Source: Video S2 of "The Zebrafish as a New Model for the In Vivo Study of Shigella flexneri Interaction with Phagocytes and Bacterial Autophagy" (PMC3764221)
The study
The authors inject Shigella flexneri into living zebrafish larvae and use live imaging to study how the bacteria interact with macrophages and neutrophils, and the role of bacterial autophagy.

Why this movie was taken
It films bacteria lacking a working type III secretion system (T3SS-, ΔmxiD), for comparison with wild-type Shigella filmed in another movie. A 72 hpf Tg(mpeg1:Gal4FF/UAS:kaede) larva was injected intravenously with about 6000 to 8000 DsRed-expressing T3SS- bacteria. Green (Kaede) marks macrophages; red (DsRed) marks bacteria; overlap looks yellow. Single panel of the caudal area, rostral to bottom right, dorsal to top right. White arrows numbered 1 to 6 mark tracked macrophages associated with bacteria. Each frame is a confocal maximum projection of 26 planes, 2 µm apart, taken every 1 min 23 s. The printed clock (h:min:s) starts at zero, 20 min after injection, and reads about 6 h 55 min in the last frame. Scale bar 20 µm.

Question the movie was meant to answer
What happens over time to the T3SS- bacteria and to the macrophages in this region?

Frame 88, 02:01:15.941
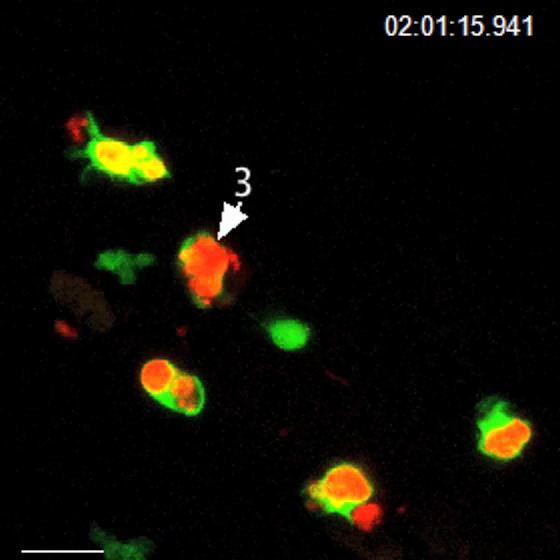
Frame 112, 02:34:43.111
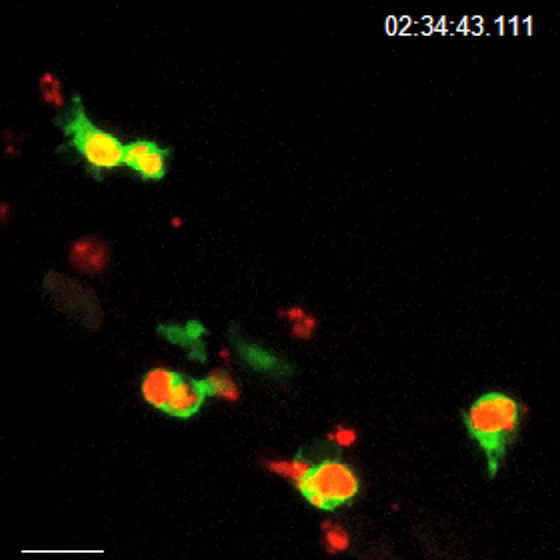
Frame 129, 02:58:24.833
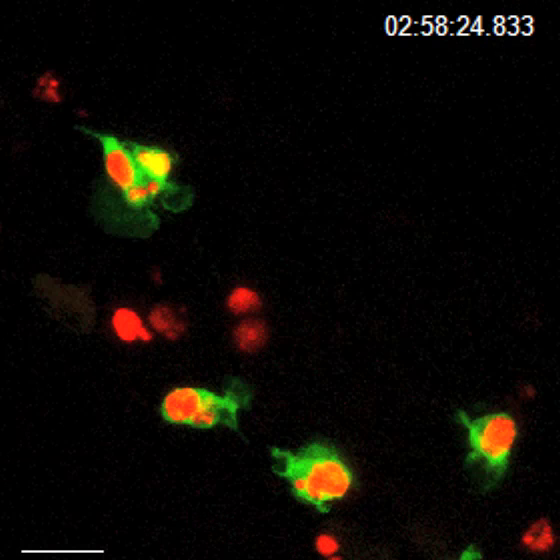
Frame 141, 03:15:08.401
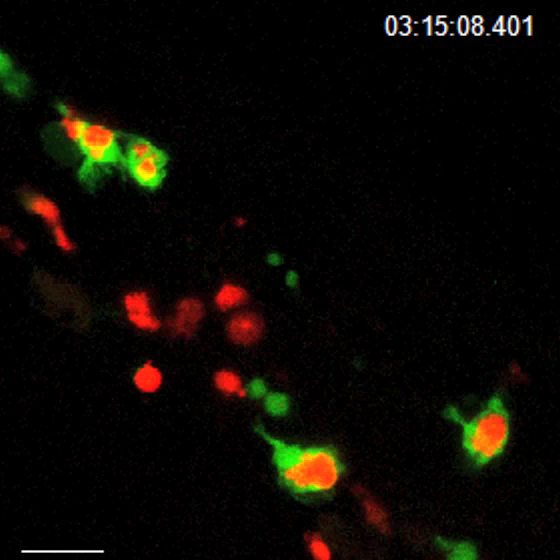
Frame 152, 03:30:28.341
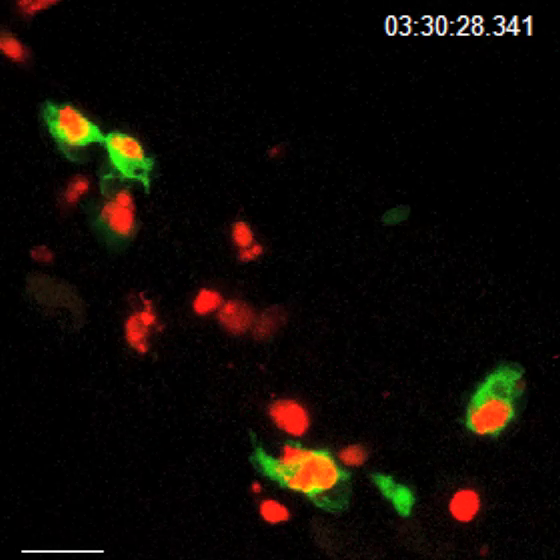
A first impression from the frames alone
Cargo and Kaede-rich cytoplasm separate before each macrophage is lost. Seen: cell 3's Kaede draws into a stalked bud that separates, leaving an almost bare DsRed mass that moves off rostrally. Cell 4's Kaede pulls away and leaves two Kaede-positive, DsRed-poor spheres. Cell 5 contracts, its Kaede shifts to one side and it leaves. Established knowledge: abrupt lysis should lose cytosolic reporter in place, which is not what happens here, and these bacteria lack the T3SS usually held responsible for macrophage death. Inference: this could be a T3SS-independent death by fragmentation, or expulsion of a huge cargo by a cell that briefly survives as the Kaede-rich piece. The second reading would change the fate assigned to cell 3. Cell 5 fits least securely because another macrophage was touching it.

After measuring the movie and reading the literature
Laden macrophages shed their cytoplasm, then leave
In one fish larva infected with disarmed Shigella, two of six tracked bacteria-packed macrophages pushed part of their cytoplasm into smooth round pieces while the bacterial load moved away; whether the cells died is untested.

Whether these macrophages die is not testable in this movie: no nuclear or death marker was filmed and only one larva received the mutant. What can be measured is how the cells are lost.

Macrophages that take up Shigella lacking the type III secretion system are said by the paper to digest them without dying. Yet three of the six arrowed cells leave the field or vanish, and in two of them cytoplasm visibly parts from cargo first.

Cell 3 is a round, heavily laden macrophage. At frames 83-88 its Kaede gathers into a cap, a stalked bud and a free smooth body about 10 um wide. A second macrophage was touching it, so I balanced the reporter. The visitor held about 1100 units before and 1014 after; cell 3 held about 3500; the bud then held 1890 and the cargo mass about 1300. About 95% is accounted for, so the bud is most likely cell 3's own. The mass is not bare: it keeps roughly a third or more of the Kaede. It moves along the vein at about 9 um/min and leaves. The free bud is seen in one frame only.

Cell 4 shows the same order of events with no macrophage body attached. Kaede over its cargo falls from 1937 to 522 in about 14 min while lobes unfold and become two smooth DsRed-free spheres, later one, then none. Its balance is poorer: spheres plus remainder account for only about 57% of the earlier Kaede, so leakage or uptake by a neighbour is open. Cell 5 is hidden by visitors and is not counted. Cells 1, 2 and 6 carried cargo without splitting.

In the one wild-type cell measured (S3, cell 3) the reporter falls fourfold in one frame with bacteria left in place. That differs from cell 3 here. But wild-type cells also form bacteria-poor lobes before bursting, and S1 and S5 were only sampled, so specificity to the mutant is not shown.

The most ordinary reading is non-lytic, apoptosis-like fragmentation. Survival of the Kaede-rich piece remains possible for cell 3 only. Heavy load as the cause is untested.

Fig S3A shows mostly red cell 3 at 02:04 and its absence at 02:22 without comment. The nearest opened comparison, a Salmonella T3SS mutant in zebrafish, spared macrophage numbers, which argues against generalising. What is left is a measured, uncommented loss of cytoplasm in two of six tracked macrophages.

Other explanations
1. Expulsion or split by a surviving cell, the Kaede-rich piece keeping the nucleus (about 15% for at least cell 3). For: stalk, one large piece, over half the Kaede. Against: the departing cargo keeps 32-46% of the Kaede; cell 4 gives two inert-looking spheres; no Kaede piece is seen crawling.
2. The cell leaves alive after shedding a large bleb (about 12%). For: the mass keeps Kaede and 8.7 um/min is a plausible crawling speed. Against: smooth outline without protrusions in checks, motion along the vein axis.
3. The Kaede pieces are visiting macrophages (about 8% for cells 3 and 4; probably a large part of cell 5's picture). Against: the visitor's Kaede is the same before and after cell 3 splits; no macrophage body is attached to cell 4 at 121-126. For: a visitor touched cell 4 at 109-120, cell 5's process touches it at 131-135, and a cell hidden in the projection cannot be excluded.
4. Unlabelled phagocytes, probably neutrophils, pull the cells apart or carry cargo away (about 10% as main cause). For: red Kaede-negative cells touch cells 3 and 5, and the paper shows neutrophils collecting dying infected macrophages. Against: the red cell beside cell 3 stays near (241,285) while the mass leaves.
5. Abrupt lysis: not supported for cell 3 (95% balance). For cell 4 partial leakage remains open, but Kaede-rich spheres persist.
6. Bleaching or photoconversion: unlikely, since cells 4 and 6 stay stable while cell 3 splits.

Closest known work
Nearest opened papers:
PMC3764221 (source, opened): wild-type Shigella makes macrophages round up and burst and neutrophils collect them; T3SS- said to cause no death. Same model; the splitting is not described.
PMC12830592 (opened): in zebrafish larvae a Salmonella SPI-1/2 mutant preserved macrophage numbers, unlike wild type, and macrophage killing was Ripk1-dependent. This points against general T3SS-independent loss; it used counts, another bacterium, dose and route. It also restates that apoptosis involves blebbing and shrinkage.
Abstracts only, not opened: PMC3430864 (non-lytic expulsion of Candida, both partners viable), PMC6935858 (vomocytosis), PMC6746390 (phagosome shuttling between zebrafish leukocytes), PMC6109148 (apoptosis of infected macrophages in adult zebrafish).
Left as new: reporter-balanced separation of cytoplasm from a T3SS-deficient Shigella load in 2 of 6 tracked macrophages of one larva. Ten searches found no such report; that is a limited search.

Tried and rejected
Visitor as source of cell 3's bud: not supported by the Kaede balance. Visitor as source of cell 4's lobes: none attached at 121-126, but earlier contact and cell 5's process leave some doubt. "Bare" cargo: rejected, the mass keeps a clear share of Kaede at bleed-through 0.14-0.20. One-frame lysis as in S3 cell 3: does not fit cell 3. Neutrophil towing cell 3: the adjacent red cell stayed. Following cell 3's bud after frame 88: not found. Kaede conservation for cell 4: claimed in my first draft from a mask that includes cell 5's process; withdrawn. Cell 5: not resolvable. Not possible here: nucleus, death markers, single planes, repeat larva, killed-bacteria control.

